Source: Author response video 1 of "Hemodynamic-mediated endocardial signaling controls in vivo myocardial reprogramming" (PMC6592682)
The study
The authors use a drug-activated transgene to kill ventricular muscle cells in living zebrafish larvae, and test whether blood flow, the mechanosensitive channel Trpv4, the transcription factor Klf2a and Notch signalling play a part in what the heart does afterwards.

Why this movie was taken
The caption says only "trpv4 mutant video". It was supplied in the reply to reviewers, apparently to show the heart and circulation of a living trpv4 mutant. It is a single greyscale panel that looks like transmitted light, with no fluorescent marker, labels, clock or scale bar. Age, any ablation and frame rate are not given for this file. The paper's related bright-field movies of wild-type and trpv4 mutant hearts were taken at 2 days post-fertilization, without ablation, at 40 ms per frame; it is unsure whether this applies here. The file has 441 frames, some of them repeats. No structure is labelled.

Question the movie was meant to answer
How do the heart and the blood move in a trpv4 mutant fish?

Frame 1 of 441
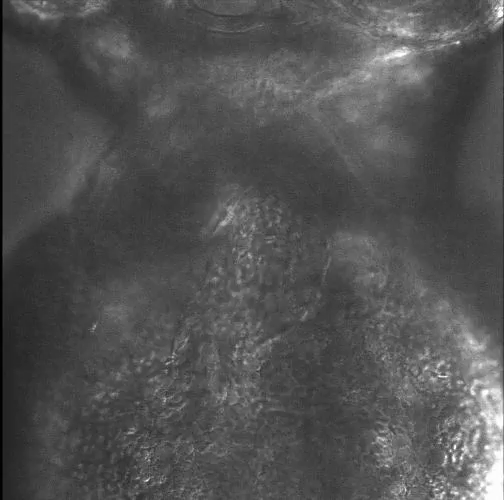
The system is the heart of a living trpv4 mutant zebrafish, probably seen from the ventral side with the head toward the top of the view and the yolk region below. In an embryonic zebrafish, venous blood collects over the yolk and enters the atrium, then crosses the atrioventricular canal into the ventricle, which ejects it through the outflow tract. Cardiomyocytes generate the beat themselves, while the endocardium lining the chambers feels the resulting shear and stretch. Trpv4 is a calcium-permeable channel that, in other work, helps endocardial cells turn those forces into klf2a expression; Notch is a further candidate in this study. The movie therefore asks whether a heart lacking normal Trpv4 still beats and moves blood, since a signalling defect means something different if the force itself is missing.

At this moment the midline tissue holds a column of small, rounded, refractile bodies, probably blood cells filling a heart chamber or its inflow, flanked by thin oblique lines that may be the chamber wall. Contrast comes only from refraction, so myocardium and endocardium cannot be told apart, and I cannot yet assign atrium or ventricle. One frame shows neither contraction nor flow, so the phase of the beat is also unknown.

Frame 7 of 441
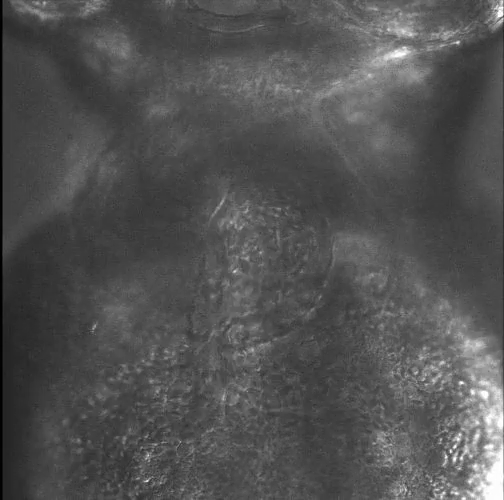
The trpv4 mutant heart is beating, and this interval captures the last part of atrial filling and the first sign of atrial contraction. The chamber nearer the head receives blood directly from the yolk side, so I provisionally call it the atrium. Its cells move headward in every new image through frames 1–5, while the wall on one side bows outward. That is what relaxed cardiomyocytes stretched by venous pressure would produce.

By frame 7 the yolk end of the chamber narrows to a waist while the head end is still full, as expected if contraction begins at the venous pole. From about frame 4 the cells at the head end also drift sideways, across the chamber's end, which may be blood starting toward the ventricle. The ventricle itself is not yet recognisable.

Mechanical stimulation is therefore present in this mutant, and the direction of venous filling can be read. Whether its strength is normal needs a wild-type comparison.

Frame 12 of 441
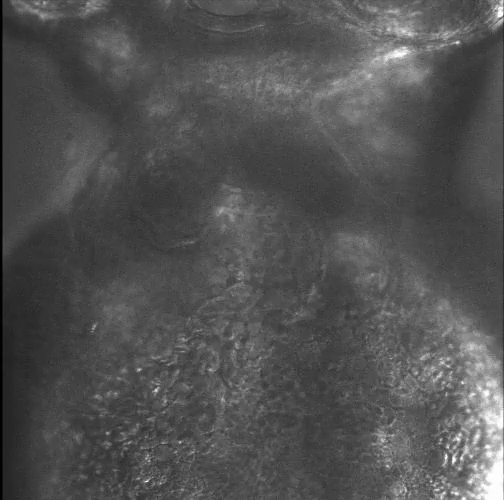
The atrium now contracts and empties, in an order that fits excitation starting at the venous pole and spreading through atrial cardiomyocytes toward the atrioventricular canal. Its bowed wall flattens first at the yolk end, becomes a straight oblique line, then draws in toward the midline. Blood cells at the head end first move headward and sideways at frame 8, then blur into streaks lying across that end by 10–11 and thin out by 12.

As this chamber shrinks, a rounded wall grows on its opposite side, reaching farther toward the yolk by frame 12. This is most likely the ventricle distending with the blood the atrium expels. Cells are too fast to follow through frames 9–12, so passage across the canal is inferred from the first sideways movement, the streak orientation and the ventricle's growth; the valve is not resolved.

Venous blood on the ventricle's side of the yolk keeps moving toward the midline and headward during the contraction. At the opposite edge of the inflow the cells nearly stop and shift slightly yolkward at 9–11, which could be a small reflux or tissue tugged by the shortening atrium.

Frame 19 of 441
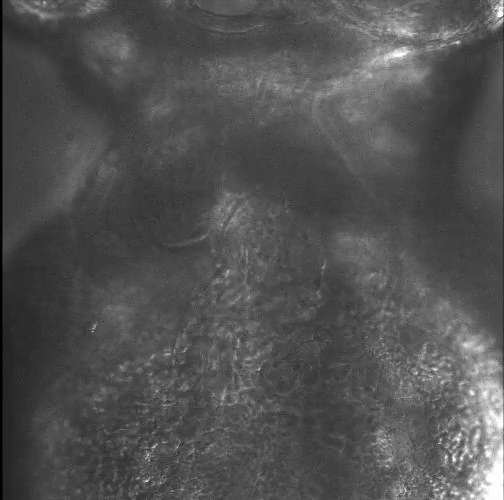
The atrium finishes contracting and starts to refill just as the ventricle begins to eject. The atrial wall facing the ventricle is pinched into a sharp notch through frames 14–17, then relaxes in 18–19, when blood cells repopulate the lumen from the yolk end and stretch into streaks as they move headward. Relaxing cardiomyocytes let venous pressure refill the chamber, and no cells are seen coming back from the ventricular side, although a narrow jet through the canal could be missed.

The ventricle's yolk-side wall reaches its lowest point at frames 15–16, when most of a round outline is visible, then lifts from 17 to 19. Its outer side wall draws inward over the same frames, and faint grain inside the outline, probably blood out of focus, moves headward toward the outflow end. Movement of the whole outline toward that end is what ejection produces; passive tugging by the atrium would not pull in the far wall.

Ventricular shortening starts about eight frames after the atrium began to contract, as an atrioventricular conduction delay would give.

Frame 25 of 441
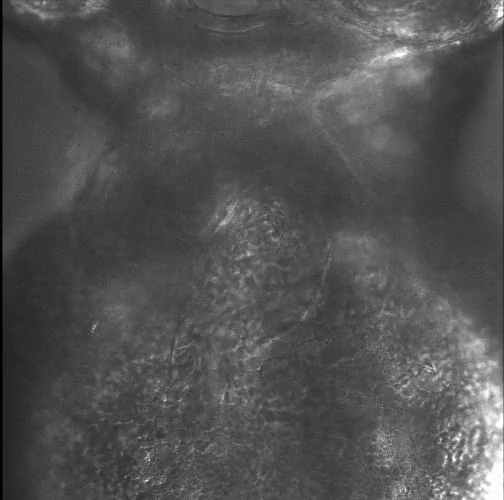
The atrium keeps filling while the ventricle finishes shortening. Blood cells move steadily headward from the venous inflow and pack into the atrium's head end, spreading toward the side that was sparsely filled, and the streaks of fast movement give way to mostly discrete, rounded cells. Relaxed cardiomyocytes are letting venous pressure stretch the chamber. Cells are still advancing at frame 25, so pressure in the atrium has not yet caught up with venous pressure, and no contraction wave is visible.

The ventricular arc shortens and lifts, then fades by about frame 24, while its outer side wall moves in toward the atrium. Ejection explains that inward movement. Simple displacement by the swelling atrium should push the ventricle the other way.

The chamber at frame 25 is back at the stage it held at frame 1, partway through filling, so one beat of this mutant heart takes about 24 frames.

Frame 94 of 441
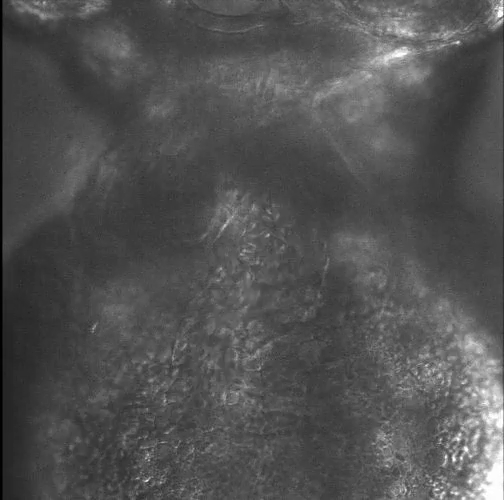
The trpv4 mutant heart keeps the same beat pattern, with no visible loss of contraction or circulation since frame 25. The atrium fills until about frames 76–79. Its yolk end is narrowing by 79–80, and most blood cells leave its head end by frames 85–88 before it refills. Emptying takes fewer frames than filling, as expected when cardiomyocytes contract together and venous pressure then restretches the relaxed wall.

The ventricle moves in the opposite sense. Its wall appears as the atrium empties, deepens into part of a rounded outline at frames 87–88, then lifts from 89 as atrial cells return. Such opposite volume changes fit blood crossing the canal and then being ejected. Each full outline, near frames 39, 63 and 87, comes one regular beat after the last, so every atrial contraction in this stretch is followed by a ventricular one.

Normal Trpv4 is therefore probably dispensable for basic alternating pumping, although stroke volume, valve closure and shear remain unmeasured.

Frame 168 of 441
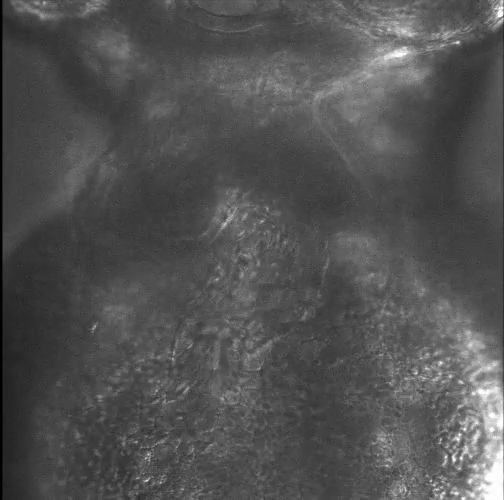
The trpv4 mutant heart repeats its two-chamber cycle without visible decline: the atrium contains about as many blood cells as at frame 94, and is slightly further into refilling. It fills until about frames 150–153, cells streak across its head end at 155–157, and few distinct cells remain there by 159–162.

The ventricular arc broadens into most of a round outline by 160–161, meeting the notched atrial wall, then lifts as the atrium refills. This probably places the atrioventricular canal near that junction. Individual cells in the ventricle are not resolved, so ejection is read from its wall and backflow cannot be excluded.

Blood over the yolk flows toward the midline from both flanks, which is venous return to the atrium. The stream on the ventricle's side runs on through atrial contraction, while the one on the atrium's side slows to a crawl, with a slight yolkward shift at 154–157, and recovers as the atrium relaxes.

Pacemaking and conduction therefore persist without normal Trpv4, leaving the endocardium exposed to cyclic flow and stretch. That fits a role downstream of force, but this movie cannot test sensing. Without the repeats, a beat takes 21 images, about 72 per minute if each lasts 40 ms.

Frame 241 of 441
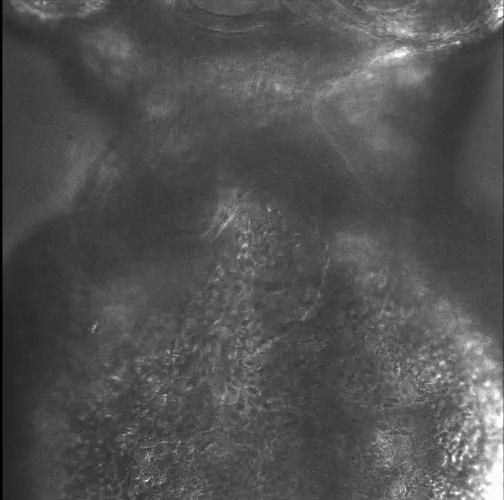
The mutant heart keeps its rhythm of atrial emptying and refilling, and blood still crosses the same chamber with no visible loss of strength since frame 168. The atrium fills through frame 223. Its wall then straightens and draws inward while cells at the head end streak at 226–229, and that end is almost clear of distinct cells at 232, where the wall is notched.

The ventricle follows about eight frames behind. Its arc is first faintly visible at 229, is deepest at 233–234, and is already lifting at 235–238 while blood cells re-enter the atrium; by 241 only its edge beside the atrium remains. Ventricular ejection and early atrial filling therefore overlap, as they do when an atrioventricular conduction delay makes ventricular contraction begin just as the atrium relaxes. The cells re-entering the atrium move headward from the yolk, so they are venous return rather than blood returning through the canal.

Atrial emptying may be overestimated, because the wall opposite the notch stays faintly curved and moving or defocused cells blur.

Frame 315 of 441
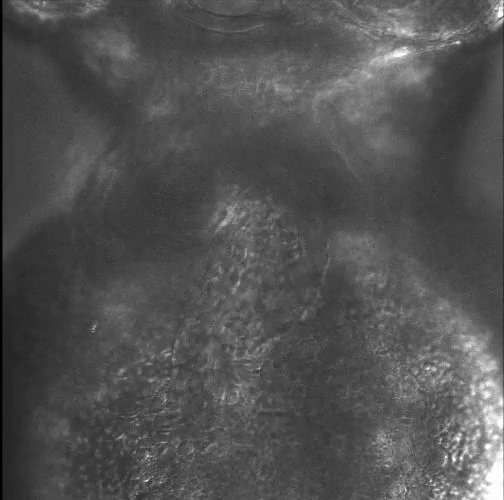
The trpv4 mutant heart still drives a full filling and emptying cycle, with no visible loss of chamber filling or wall movement since frame 241. The atrium holds more cells across its head end at 315 than at 241, but it is only slightly further into refilling, so this is not evidence of a larger stroke.

Atrial cardiomyocytes shorten after frame 298, and at 300–301 blood cells streak sideways at the head end, aligned with the route toward the ventricle. By 303 that end has few distinct cells and the wall is notched. The ventricular arc appears at 301–302, is deepest where it joins the notched wall at 304–306, and has lifted by 307–309 as cells re-enter the atrium. The ventricle is thus already shortening when atrial filling restarts, again about one conduction delay behind the atrium.

The cells that streak near the venous inflow at 303 move toward the midline and headward, so they are continuing venous return. On the atrium's side of the yolk the stream stalls and shifts slightly yolkward at 300–302, which could be a brief reflux or tissue pulled by the contracting wall. Through the refilling atrium, the cells advance headward.

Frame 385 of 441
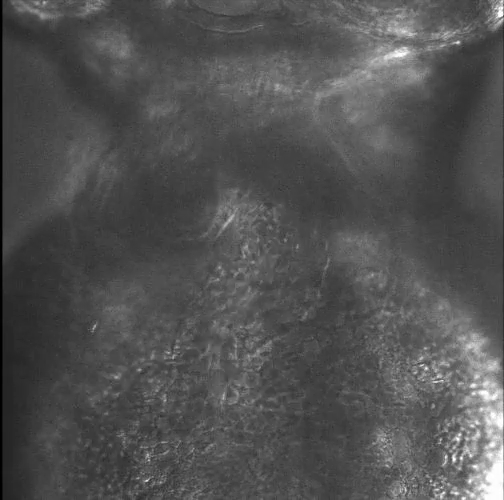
The trpv4 mutant heart keeps a stable, regular two-chamber beat, with no visible loss of filling or wall motion since frame 315. A full ventricle beside a notched, emptied atrium recurs every 24 frames, which is 21 images without the repeats, and the interval varies by no more than one image so far. Pacemaking is therefore steady; at 40 ms per image it would be about 72 beats per minute.

Atrial cardiomyocytes begin shortening around frames 369–370 and draw the wall inward by 372–373, when blood cells streak across the head end. The ventricular wall appears at 374–375, curves down to meet the notch and is deepest at 377–378. It has lifted by 379–382, as streaked cells repopulate the atrium, and only a faint remnant stays in view at 385. The ventricle thus fills while the atrium empties and begins to shorten about eight frames after it, which favours separate excitation after a conduction delay over simple displacement.

Regular cyclic force therefore persists without normal Trpv4. The order of filling points to forward flow across the canal, although no cell can be followed through it.

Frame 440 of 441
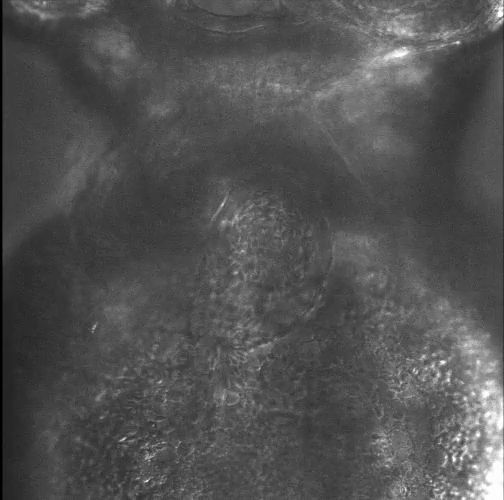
The trpv4 mutant atrium ends the movie full again, after further complete beats with no visible loss of filling or wall motion. It is still distended at 416–419. By 422 its blood cells streak sideways toward the ventricle, and by 425 its wall is notched and its head end has few distinct cells. This rapid emptying fits coordinated cardiomyocyte shortening. Refilling is slower, with cells moving headward from the yolk from about 428 and packing the head end by 440.

The ventricular wall is faint at 421–422, curves to the notch and is deepest at 425–426, has already lifted by 428, then shortens through 431–434 and is gone by 437, again about eight frames behind the atrium. Where it meets the atrium, short oblique lines become distinct as it retracts and steepen as the atrium fills. These may be tissue of the atrioventricular canal, but no valve leaflet is resolved.

Alternating pumping and forward venous filling therefore persist in this mutant, so absence of beat or flow cannot explain any signalling defect. Weaker shear, or backflow in the unresolved canal, could still contribute.

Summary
The trpv4 mutant heart works as two chambers beating in sequence. Venous blood streams over the yolk to the midline and moves headward into the relaxed atrium, whose cardiomyocytes then shorten and push it toward the ventricle. No structure is labelled; chamber names rest on where blood enters, the order of movement and the position of both chambers.

The atrium is filling at frames 1–7. Its wall draws in from the yolk end by 12 and is notched through 14–17, and blood cells return by 19–25. Later emptied states recur at about 85–88, 159–162, 232, 303, 376 and 425. There are about 18 cycles of 24 frames, or 21 images once exact repeats are removed, and beat intervals differ by at most one image. Emptying takes fewer frames than refilling.

The ventricle expands while the atrium empties. Its wall is deepest at 15–16, 87–88, 233–234, 304–306, 377–378 and 425–426, about eight frames after atrial contraction begins, and it shortens as the atrium starts to refill. That lag fits an atrioventricular conduction delay. By 440 the atrium is full again.

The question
The movie answers most of the question. The mutant heart beats regularly, the atrium refills with blood from the yolk moving headward, and head-end cells move toward the ventricle as it contracts. Normal Trpv4 is therefore not needed for basic contraction or forward filling, and absence of beat or flow cannot explain a signalling defect in this fish.

The recording is image-for-image the same as the paper's Figure 5—video 2, captioned as a trpv4 mutant at 2 days with normal blood flow. Its companion wild type beats every 20.4 images against 20.9 here, and shows the same pulsed streams converging over the yolk. At 40 ms per image that is about 74 and 72 beats per minute.

One fish of each genotype, at different focal planes, cannot show that flow is quantitatively normal. Blood cells cannot be tracked across the canal, so stroke volume, shear and backflow remain unmeasured, and neither klf2a nor Notch is visible.

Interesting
1. The lines at the presumed atrioventricular junction sweep headward in every cycle as the atrium fills. The sweep starts as the ventricle shortens, so ventricular pull may begin it, but it continues after the ventricle has stopped shortening, when the filling atrium may push it. The motion is certain, its cause is not. Fast light-sheet imaging with myocardial and endocardial reporters, before and during atrioventricular block, would separate these.

2. Blood re-entering the atrium comes from the yolk, with no visible return from the ventricle, yet retrograde flow occupied 35 ± 7% of the cycle in the canal of control embryos at 48 hours, and klf2a depended on it [PMC2773122]. The canal here is probably too blurred to show it. At the venous inflow, the stream on the atrium's side stalls and shifts slightly yolkward during atrial contraction (9–11, 154–157, 300–302), which could be reflux or tugged tissue. Tracking gata1-labelled cells in mutants and siblings would tell.

3. Both fish beat slowly if 40 ms per image is right, compared with 137 ± 8 beats per minute reported at 48 hours near 27 °C [PMC13262856]. Because the wild type is equally slow, temperature or anaesthetic is a likelier cause than the mutation, and another trpv4 mutant allele had a normal heart rate [PMC10817848]. Time-stamped recordings of siblings would test it.

